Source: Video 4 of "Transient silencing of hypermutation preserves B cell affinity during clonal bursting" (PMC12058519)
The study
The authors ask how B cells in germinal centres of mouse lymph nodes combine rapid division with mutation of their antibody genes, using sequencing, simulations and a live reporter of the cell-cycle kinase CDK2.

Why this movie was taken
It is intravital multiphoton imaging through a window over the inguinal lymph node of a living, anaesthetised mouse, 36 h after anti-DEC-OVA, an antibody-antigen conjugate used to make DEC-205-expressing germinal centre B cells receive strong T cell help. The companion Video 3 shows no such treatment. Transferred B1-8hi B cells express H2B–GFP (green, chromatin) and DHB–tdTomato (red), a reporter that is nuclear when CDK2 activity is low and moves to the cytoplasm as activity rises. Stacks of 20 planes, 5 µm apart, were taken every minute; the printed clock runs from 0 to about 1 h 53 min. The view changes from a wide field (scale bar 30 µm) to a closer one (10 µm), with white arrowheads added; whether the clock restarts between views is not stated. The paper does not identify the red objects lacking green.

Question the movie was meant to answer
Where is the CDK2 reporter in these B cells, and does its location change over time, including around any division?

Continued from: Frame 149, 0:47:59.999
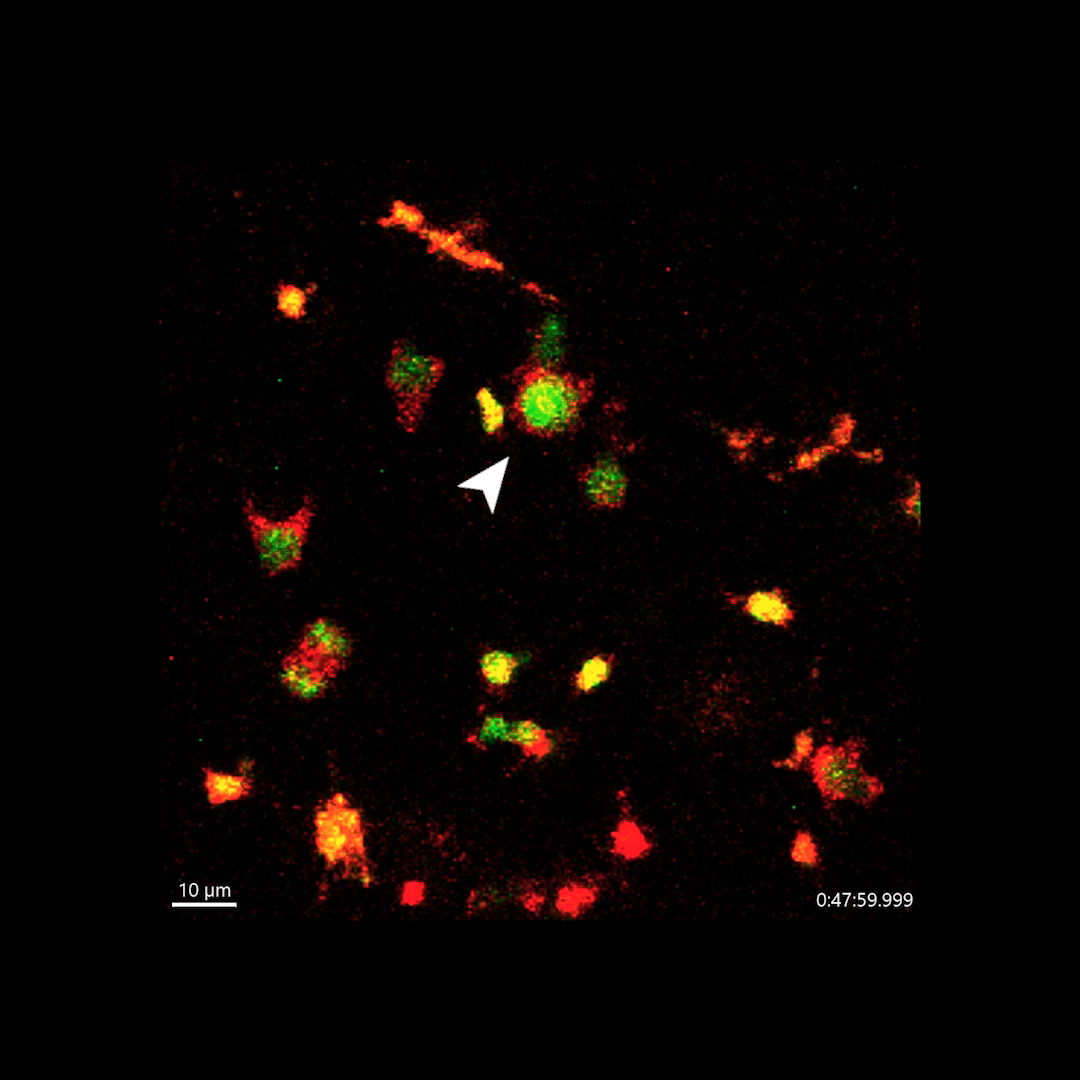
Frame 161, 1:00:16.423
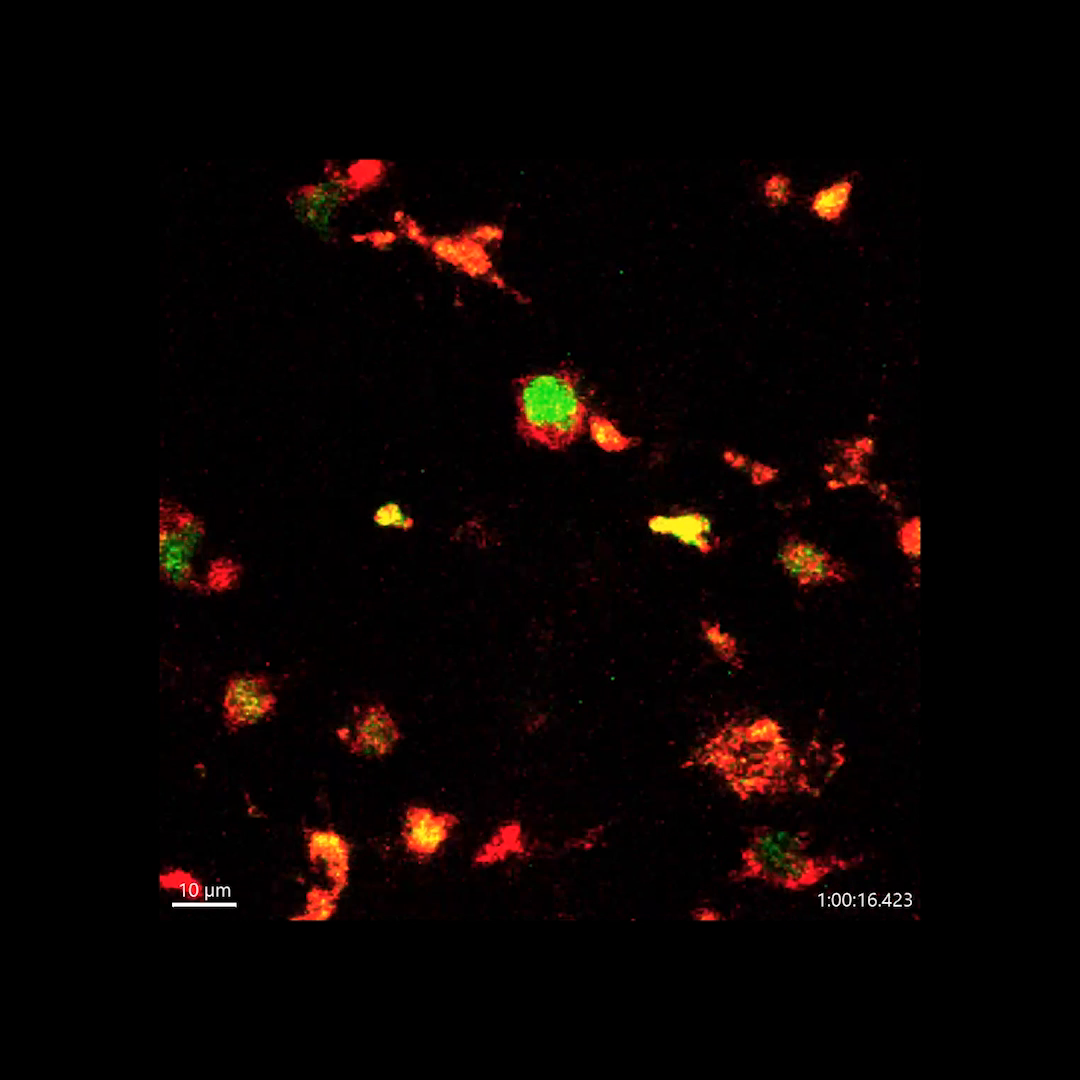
The arrowed B cell stays CDK2-active and undivided for these twelve minutes, as expected of a cell completing S or G2. Its large H2B–GFP nucleus stretches at about 54 minutes and rounds up again, with DHB–tdTomato still in a rim, thicker on one side by 60. The mixed signal at about 51 minutes is probably a compact motile body crossing it: one appears at the far side by 54 and crawls away. A different compact body touches the cell at 60.

Below it, a small pair matches the probable daughters born near 48 minutes, supporting a shared clock and strengthening the arrowed cell's identity. They separate from about 7 to 20 µm. Their reporter, initially massed between them, overlaps H2B in both by 60 minutes with little rim. This view makes both tracks clearer, supporting nuclear re-import as CDK2 activity falls within roughly ten minutes, although overlying cytoplasm could contribute.

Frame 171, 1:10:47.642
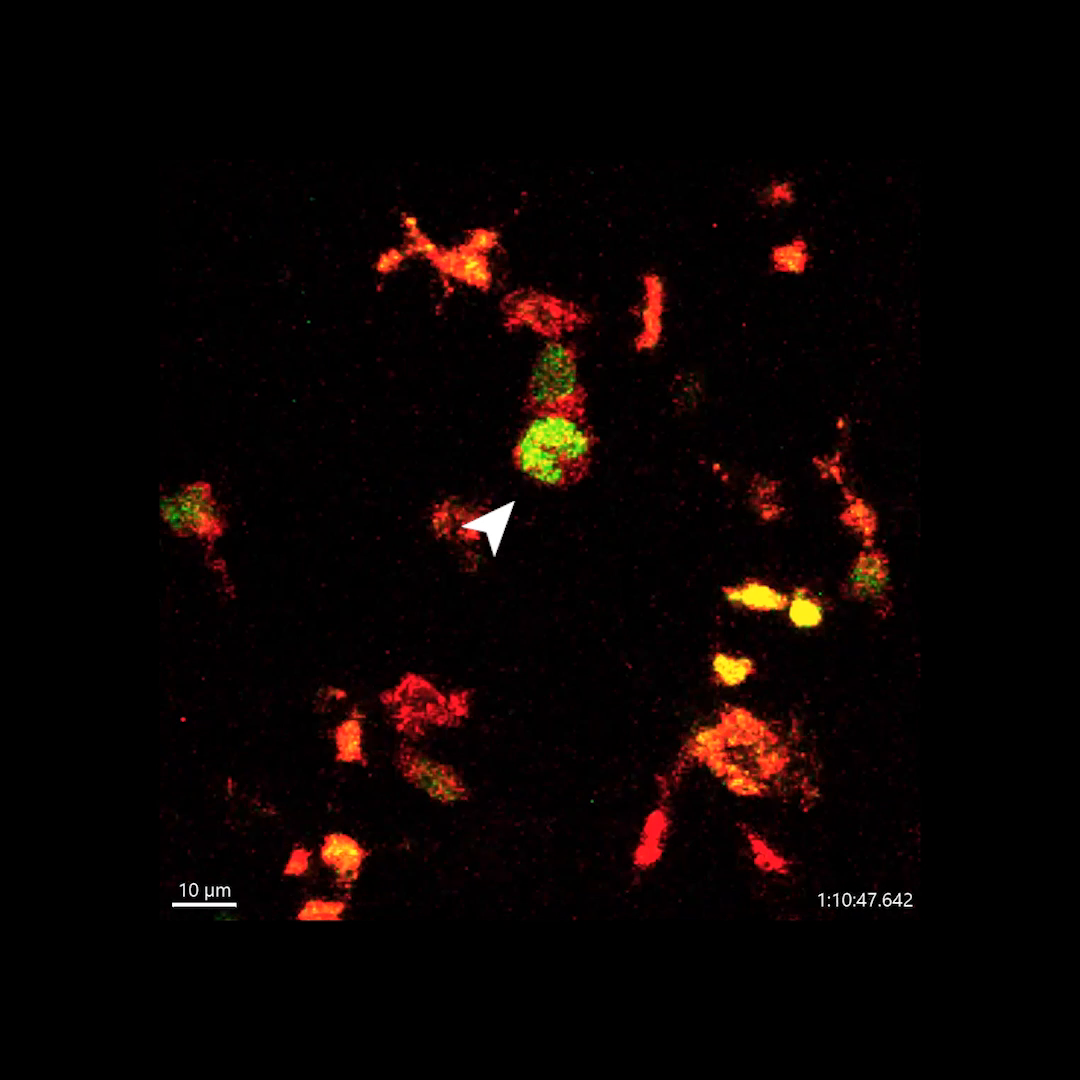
The arrowed B cell probably enters mitosis between about 1:06 and 1:09. Its DHB–tdTomato still forms a rim at 1:06, then appears throughout the H2B–GFP area by 1:09. At 1:11 the chromatin is patchy and curves around a reporter-filled gap in a rounded cell. Nuclear envelope breakdown would explain a shift this fast, so the reporter's entry need not mean that CDK2 activity has fallen. The patchiness fits condensing chromosomes, though no metaphase plate is resolved and the cell has not divided. The timing matches the large cell in the wide view. The cell lying against its upper side has its own dimmer H2B nucleus, confirming that the earlier pear shape came from a neighbour.

The earlier-born probable daughters keep mixed signal with little rim to about 1:05, compatible with low CDK2 activity. Their tracks then become unreliable: one is lost, and the other's likely position holds a mixed cell beside a reporter-rich mass that could be its cytoplasm or another cell.

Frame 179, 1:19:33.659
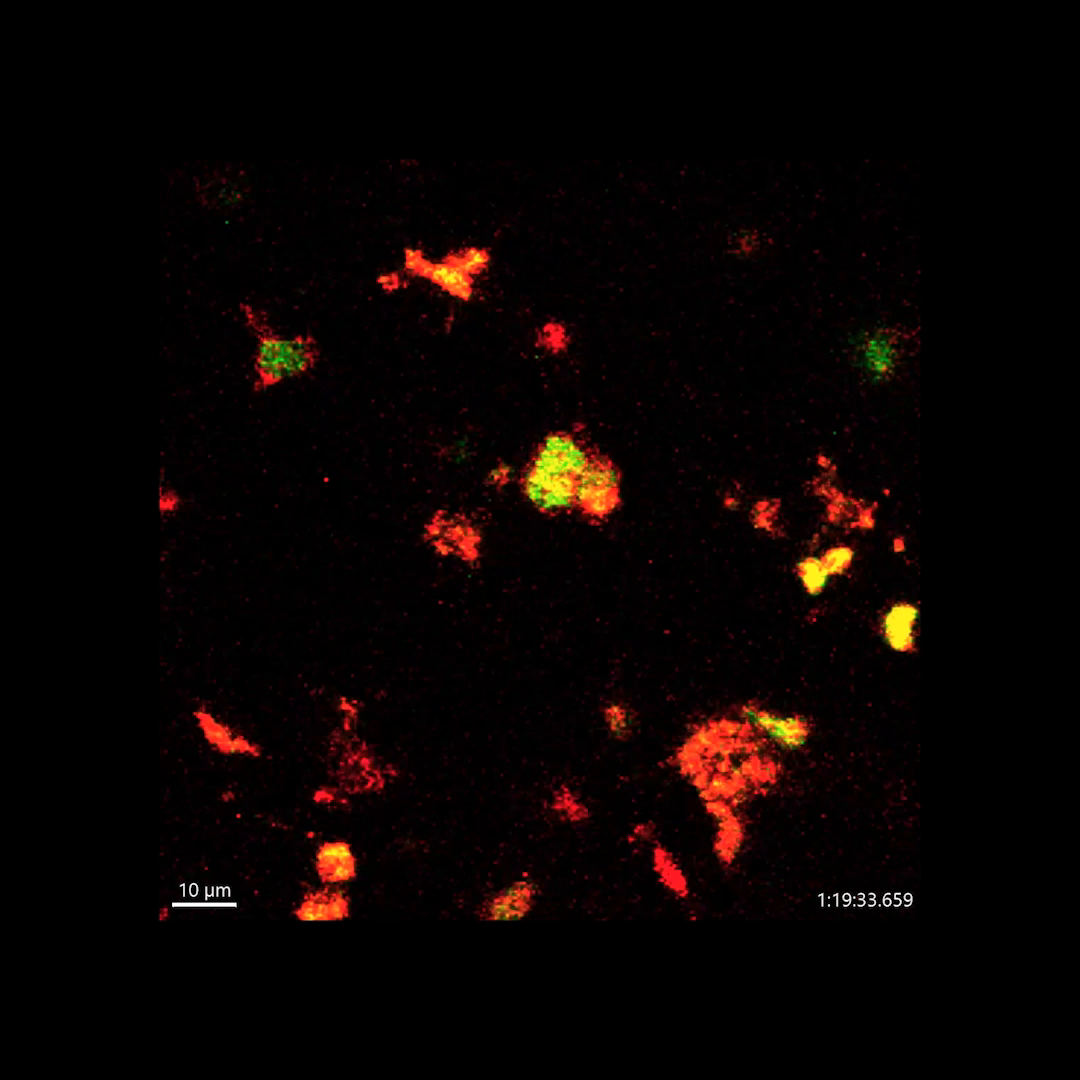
The arrowed B cell probably remains in mitosis, with no separated daughters yet. From about 1:12 to 1:17 it stays round, with H2B–GFP forming a ring about 11 µm across around a DHB–tdTomato-filled centre. A prometaphase chromosome ring, or a plate seen end-on, would leave the reporter mixed in the middle without requiring CDK2 activity to fall. By 1:19 the ring is no longer visible and the chromatin forms a taller, uneven mass, perhaps reorganised or turned.

The dimmer neighbour slides from above the cell to its right side by 1:17, and a reporter-rich body is pressed there at 1:19, probably the same cell.

Two compact bodies touch the large granular cell at 1:12, but neither touches it at 1:15. One probably lies clear above it by then, as expected of a body moving past, while the other cannot be followed, so its capture is neither seen nor excluded. By 1:19 the granular cell appears to extend a thick process, consistent with a macrophage, though a body pressed against it would look the same.

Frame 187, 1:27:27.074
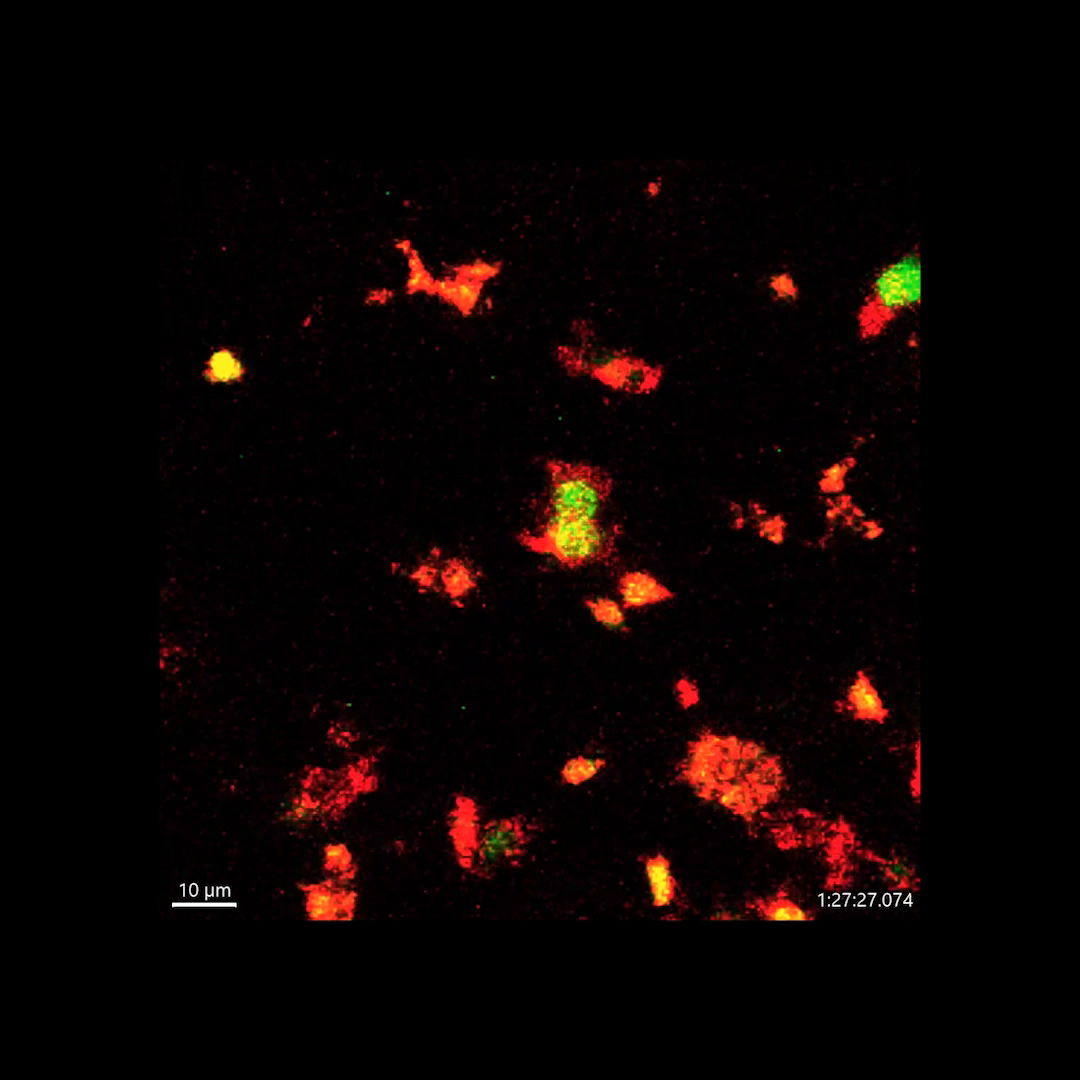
The arrowed B cell very probably divides between about 1:19 and 1:21, when its H2B–GFP resolves into two similar masses roughly 8 µm apart with DHB–tdTomato between them. If the envelope broke down at 1:06–1:09, anaphase follows some 10–15 minutes later. The chromatin masses then sit closer, about 5–6 µm from 1:23 to 1:27, perhaps as the daughters round up against each other or turn in depth.

By 1:27 both daughters have smooth, round nuclei. The upper one still holds much of its reporter outside, while the lower one looks mixed but has a reporter-rich wedge against it. Nuclear re-import is therefore not yet secure: passing bodies could add to the mixed signal, and a lag while new nuclei import the reporter would fit equally.

The granular cell's "process" at 1:19 was probably a separate motile body: a bright object occupies that site at 1:21, overlies the cell at 1:23, and is no longer visible there by 1:25. Movement across the cell's surface would fit, but brief capture by the cell cannot be excluded.

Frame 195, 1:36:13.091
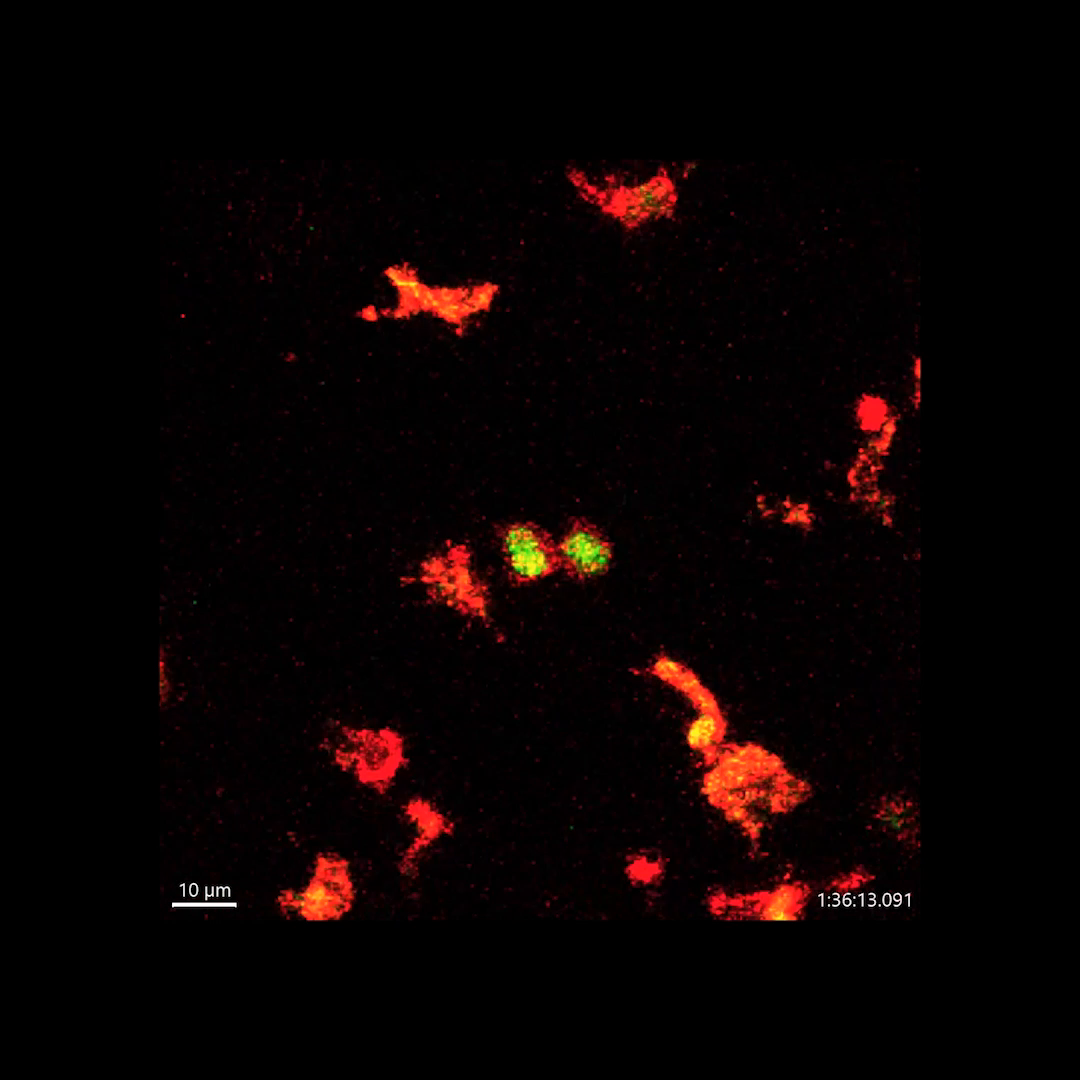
The arrowed cell's probable daughters part with reporter spread over as well as around their nuclei, as expected if import into the re-formed nuclei has at least begun. The pair turns from stacked to side by side by about 1:32, and the nuclei separate from 6 to 9 µm by 1:36, matching the wide view's spacing and strengthening the identity and shared clock. A compact body and probably the dim neighbour still crowd them at 1:30–1:32, but by 1:36 both stand clear, so the DHB–tdTomato over H2B–GFP is unlikely to come from neighbours.

Some 15 minutes after the inferred anaphase, the two daughters look alike, with reporter slightly weaker around each nucleus than over it. Before mitosis it was typically about one and a half times stronger around the mother's nucleus. The evenly mixed mitotic cell gave a similar balance to the daughters, so import may be incomplete or their CDK2 activity intermediate.

The daughters travel slowly, whereas a dim-H2B, probably CDK2-active B cell above them crawls about 27 µm, trailing a thin tail. A motile body touches the granular cell at 1:36, without visible engulfment.

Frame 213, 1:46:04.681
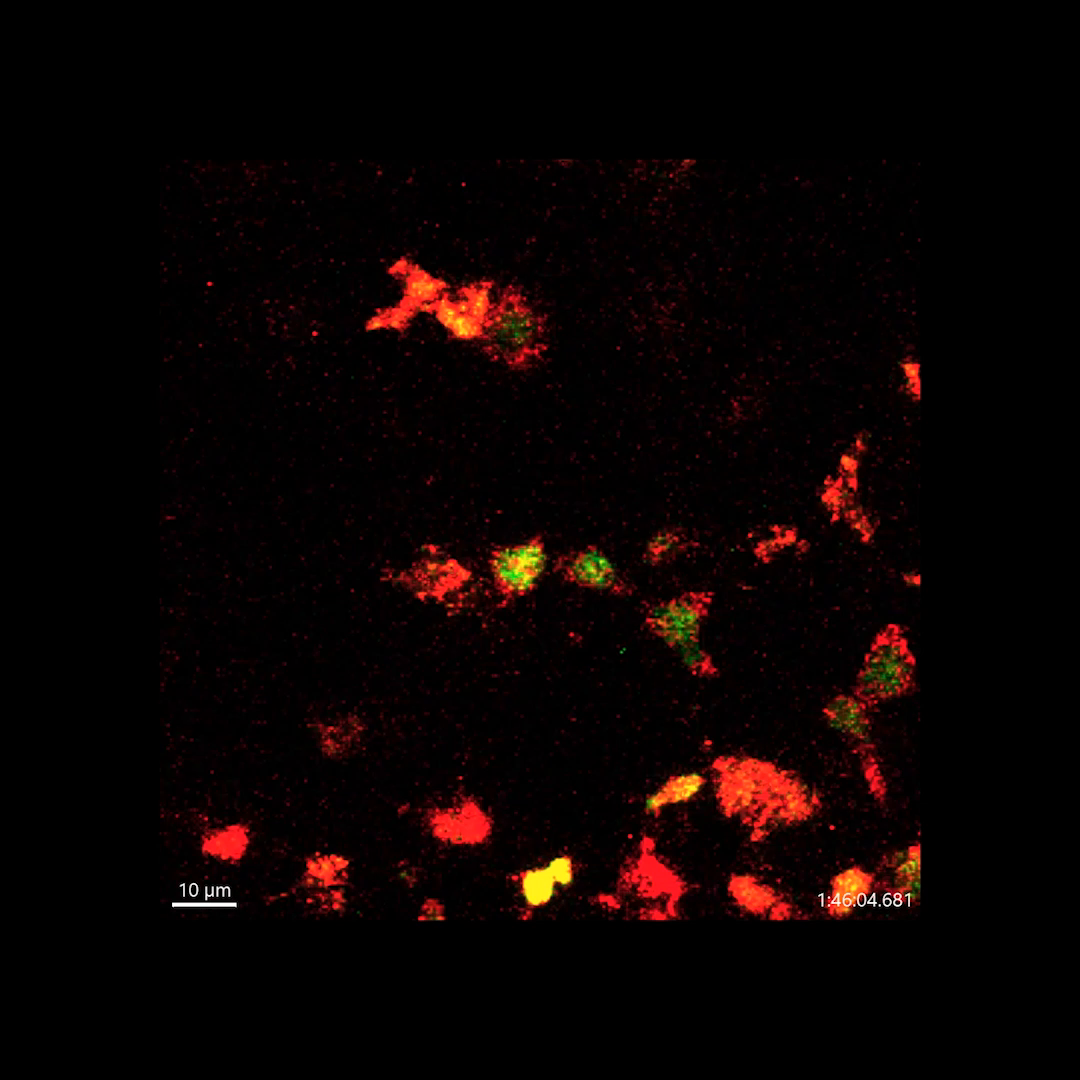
The arrowed cell's daughters seem to remain in a low or intermediate CDK2 state about 25 minutes after the inferred anaphase, with no sustained return to a strong reporter rim. Arrowheads mark both from 1:38 to 1:42, so the authors evidently follow them as a pair. They move apart to about 16 µm by 1:40, again matching the wide view, then drift back to 11 µm by 1:46. At about 1:40 the right daughter is the more mixed, while the left has more DHB–tdTomato around its H2B–GFP nucleus; by 1:41 the two look alike, and by 1:46 the left is mixed. Rotation or changing depth could produce such swings, so they are not secure CDK2 transitions. The right daughter also dims from 1:42 and almost disappears by 1:45, probably by moving in depth. The cell below it at 1:46 is a crawling B cell that arrived from 1:44, not a daughter.

Probably one motile body curls up against the granular cell, shifts along its edge and lies free by 1:46, so it was not engulfed. Its movement alone does not show whether it is a living cell or a fragment.

